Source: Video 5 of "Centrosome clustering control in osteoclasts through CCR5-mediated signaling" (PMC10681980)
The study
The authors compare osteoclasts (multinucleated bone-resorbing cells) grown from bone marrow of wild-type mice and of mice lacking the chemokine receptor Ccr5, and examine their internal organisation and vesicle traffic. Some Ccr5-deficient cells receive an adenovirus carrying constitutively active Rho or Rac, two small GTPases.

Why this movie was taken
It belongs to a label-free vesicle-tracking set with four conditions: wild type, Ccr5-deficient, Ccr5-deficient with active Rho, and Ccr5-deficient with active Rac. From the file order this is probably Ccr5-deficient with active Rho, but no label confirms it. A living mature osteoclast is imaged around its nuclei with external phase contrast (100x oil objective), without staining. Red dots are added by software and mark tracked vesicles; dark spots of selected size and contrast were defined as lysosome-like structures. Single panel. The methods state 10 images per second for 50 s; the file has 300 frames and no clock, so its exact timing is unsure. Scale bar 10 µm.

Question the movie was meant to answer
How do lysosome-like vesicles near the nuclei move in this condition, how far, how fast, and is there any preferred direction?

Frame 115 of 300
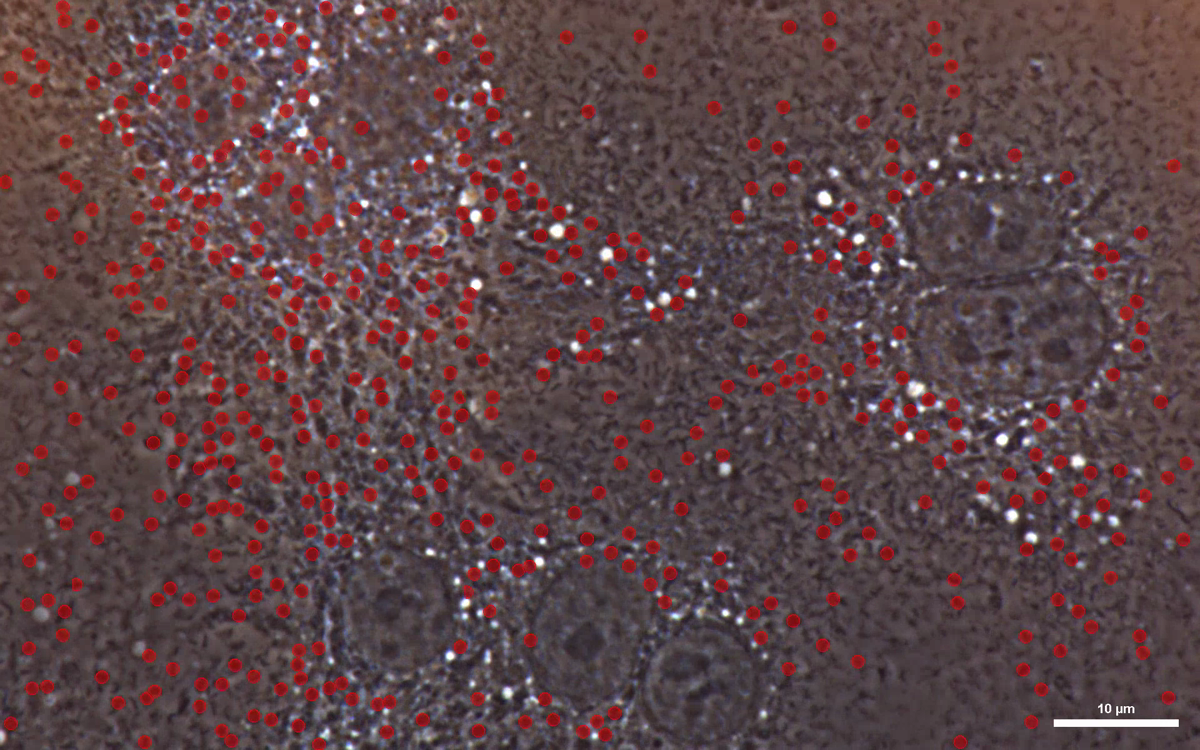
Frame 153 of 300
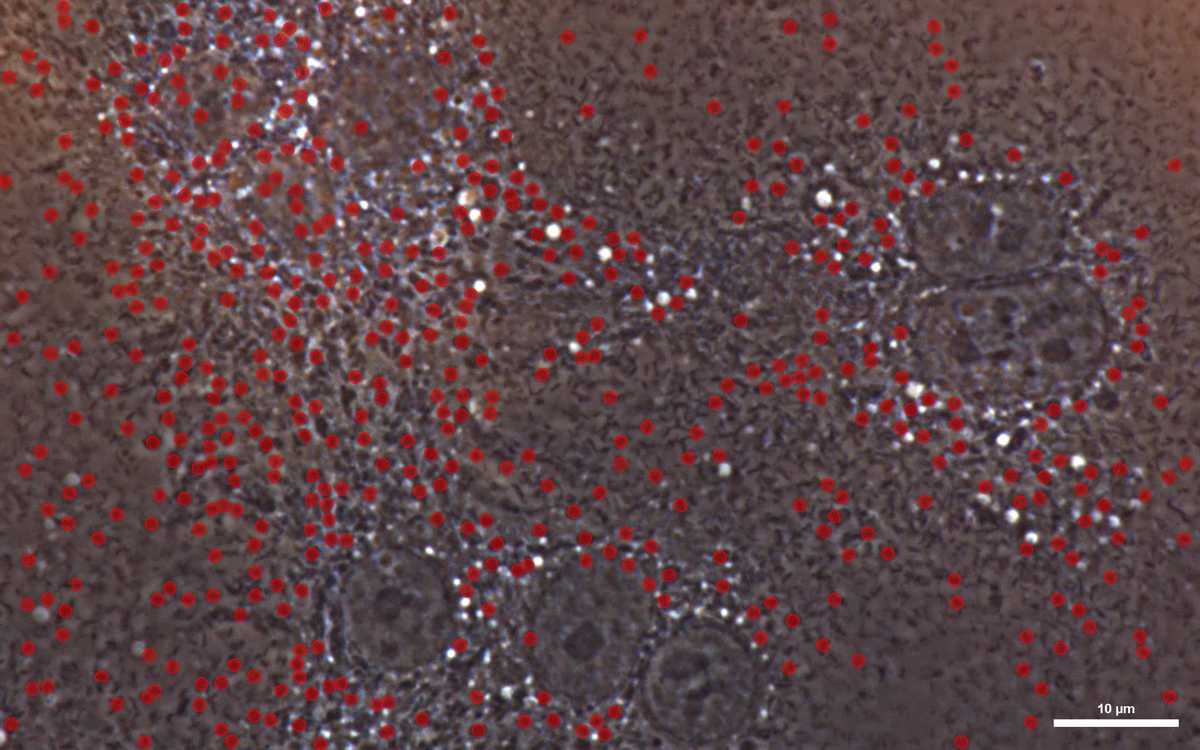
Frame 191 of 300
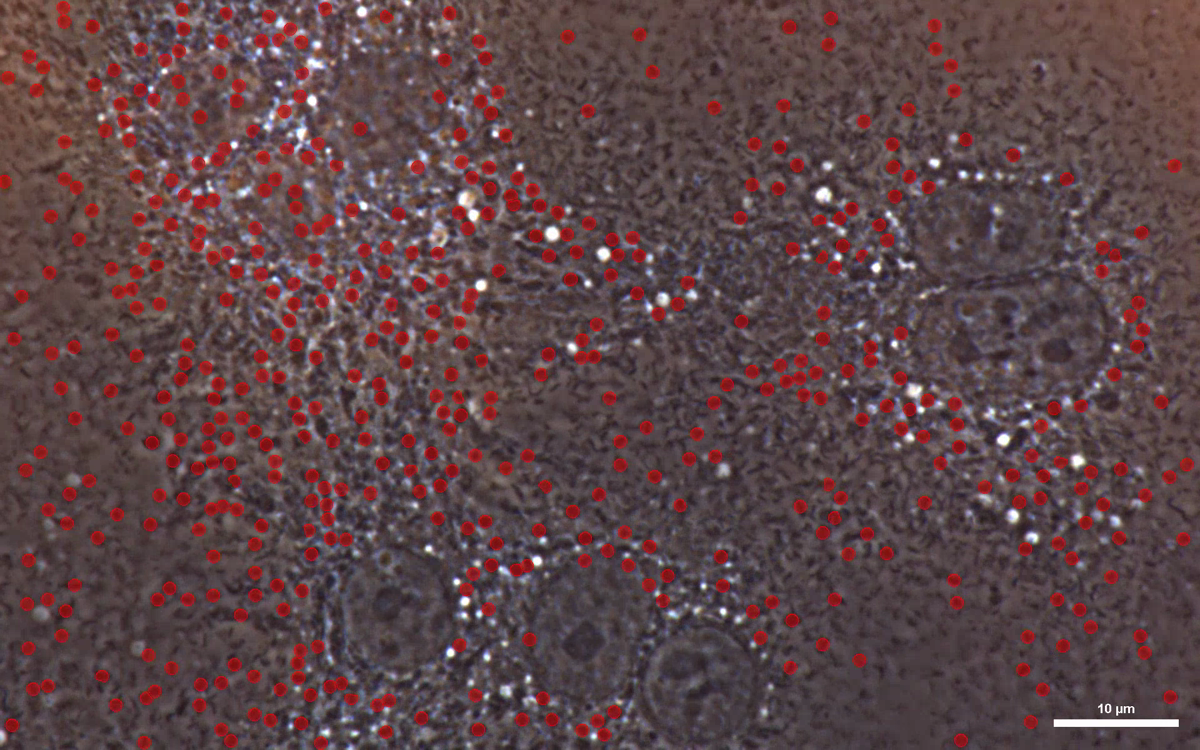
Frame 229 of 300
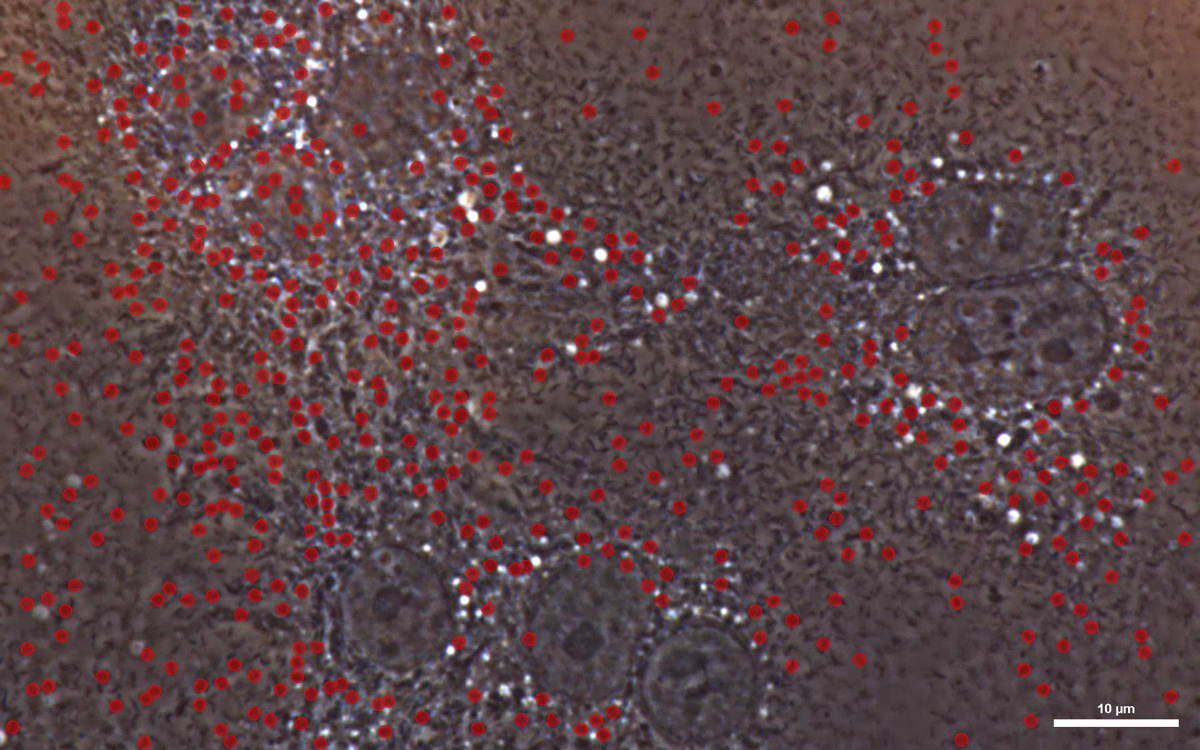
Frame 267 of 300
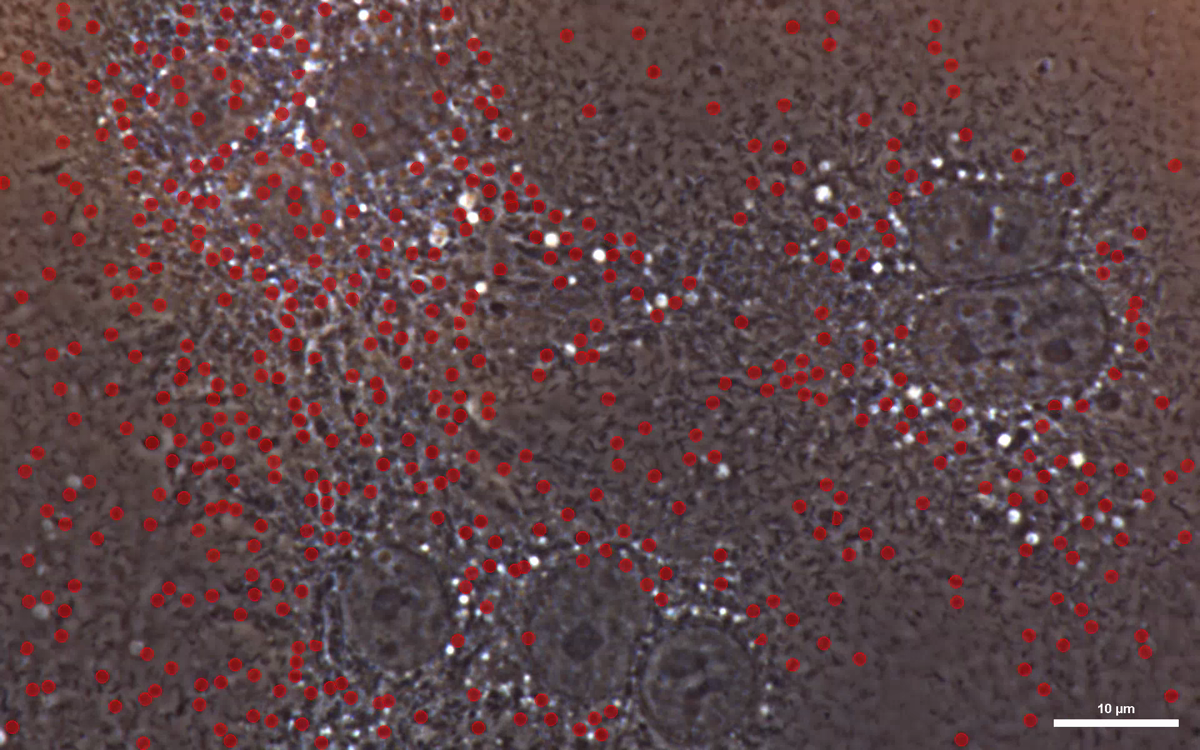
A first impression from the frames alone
Opposing drifts converge on one small zone, and a dark body becomes visible there. Seen: the band granules and a tracked vesicle beside the band move toward the crowded region, while the refractile edge granule moves the other way. The tracked vesicle and edge granule therefore close on each other, from roughly 3 to 2 µm by eye from the contact sheets. Around frames 240-257 a dark body of about 1 µm gains contrast beside this zone. The notes treat the drifts and the dark body separately; their shared location is new. Inference: this could be a local contractile node drawing cytoplasm in from both sides, with the dark body squeezed into focus, or formed by fusion, where organelles are packed together. Other possible causes are dynein-driven gathering at a microtubule focus, or local thinning or thickening of the cell. Actomyosin is known to form contractile foci in other cells, but no filament is labelled here.

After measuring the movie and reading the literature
Granules approach, but no contractile node is shown
In one osteoclast a few bright granules and one tracked dot creep about half to one and a half micrometres closer together, but the surrounding material shows no secure pull to one point, and a dark body was already there in the first frame.

What could not be tested comes first: there is no focal stack, filament label, drug, second cell or certain clock. This is one cell, and 0 of 3 comparable movies has a matching junction.

The granule movements are real. The bright edge granule moves right and down by about 0.6 µm each way; two large band granules move left by about 1.0-1.25 µm. The edge granule and nearby tracked dot close from 3.05 to 1.78 µm by frame 181, then separate to about 2.2. The dot did not jump. This is unusual motion: only 4 of 649 background pairs of similar spacing closed as much as this pair did after frame 115, and 0 of 2,963 longer pairs matched the edge-to-band closing. So drift alone is not the answer for these granules.

One shared sink is not established. Dense flow, which recovered a synthetic sink, has one of its deepest sinks near the junction, but centred on the band granules, about 5 µm from the dark body. Unmarked texture gives convergence including zero in 2 of 2 windows at the zone. Pairs centred there close in 58 of 103 cases, near chance; short straddling pairs close in 4 of 5, which leans the other way but is too few. Near the edge granule 5 of 8 features drift left and 3 right. Secure convergence appears in 1 of 7 windows, on the lower border, where both sides drift left at different speeds.

A dark body of equal or higher contrast lies there in frame 1, dims by frame 181, and a patch in nearly the same place strengthens from about frame 193 to 247. Two patches exchange prominence in between, so they may not be one object, and a later patch could be newly in focus. Its appearance does not show fusion. A compression-like refresh at 250/251 lies in the reader's window. Against my reading, divergence near the band is strongest at frames 245-263, overlapping the contrast rise, although the larger step spans the refresh.

My explanation, about 75%: uneven drift plus real individual granule motion, with a pre-existing structure changing focus, contrast or position. Extended border compression is 15%, a contractile node 4%, a dynein focus 4%, artefact throughout 2%. All causes are inferred.

The source reports distances, velocities and pooled vectors, not where motions meet. The nearest paper opened, PMC5550915, shows actin flowing away from a contact between cells. The combined claim scores low: the granule motion stands, the node and the newly appearing body do not.

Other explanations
(1) Weak extended compression along the crowded/thin border, by contraction, height change or sliding layers: about 15%. FOR: lower border -7.3%, interval excluding zero, gradual build-up. AGAINST: 1 of 7 windows, seen after looking, and the border window at (475,410) includes zero (-0.013, -0.039 to +0.014); both sides there move left at different speeds rather than oppositely.
(2) Local contractile node with dark body squeezed into focus or formed by fusion: about 4%. FOR: flow sink near the band, late divergence overlap, unusual granule closing, 4 of 5 short pairs. AGAINST: texture tests, 5 µm offset, dark body in frame 1.
(3) Dynein gathering at a microtubule focus: about 4%. FOR: band granules and a small granule (about 1.9 µm left) move toward the crowded area. AGAINST: edge granule moves the other way; no radial pattern or centrosome marker.
(4) Stage drift, magnification or compression making the whole effect: about 2%. FOR: refresh at 250/251 changes sharpness. AGAINST: median drift about 1 px, granule motions differ locally, and contrast rises before the refresh.

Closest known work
PMC5550915 (passages opened), nearest: symmetrical actin flow at the osteoclast fusion zipper-like structure, mean 3.3 µm/min. Same: paired motion on either side of a narrow osteoclast zone. Differs: labelled actin at a contact between two cells, flowing from the cell edge inward, away from the contact; here unlabelled granules approach each other.
PMC7759381 (passages opened): organelles, microtubules and F-actin in frog egg extract move together as a deforming gel that can locally compress. Same kind of physics; different system and labels.
PMC5477492 (abstract only): local RhoA activation drives actin flow; labelled and controlled.
PMC3207863 (abstract only): LIS1/dynein/Plekhm1 in osteoclasts; relevant to the dynein rival.
PMC12914761 (abstract only): external apodized phase contrast shows several organelle types.
Left as new: only the closing of a few granules in one cell, without a demonstrated cause; not enough for a new finding.

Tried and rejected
A node from the flow map alone: its minimum sits on the band granules and texture tracking does not confirm it. Overlay jump as cause of closing: rejected, largest step 1.43 px. Closing as ordinary background pair motion: rejected, 4 of 649 and 0 of 2,963. Dark body as new object: a dark body is in frame 1. Contrast rise made wholly by compression: rise begins before 250/251. A check printed nothing; flow was rerun. No speeds are given because the frame interval is unsure. The background pair set covers only x 330-720, y 60-700, and pairs share features, so its counts are descriptive, not independent trials.

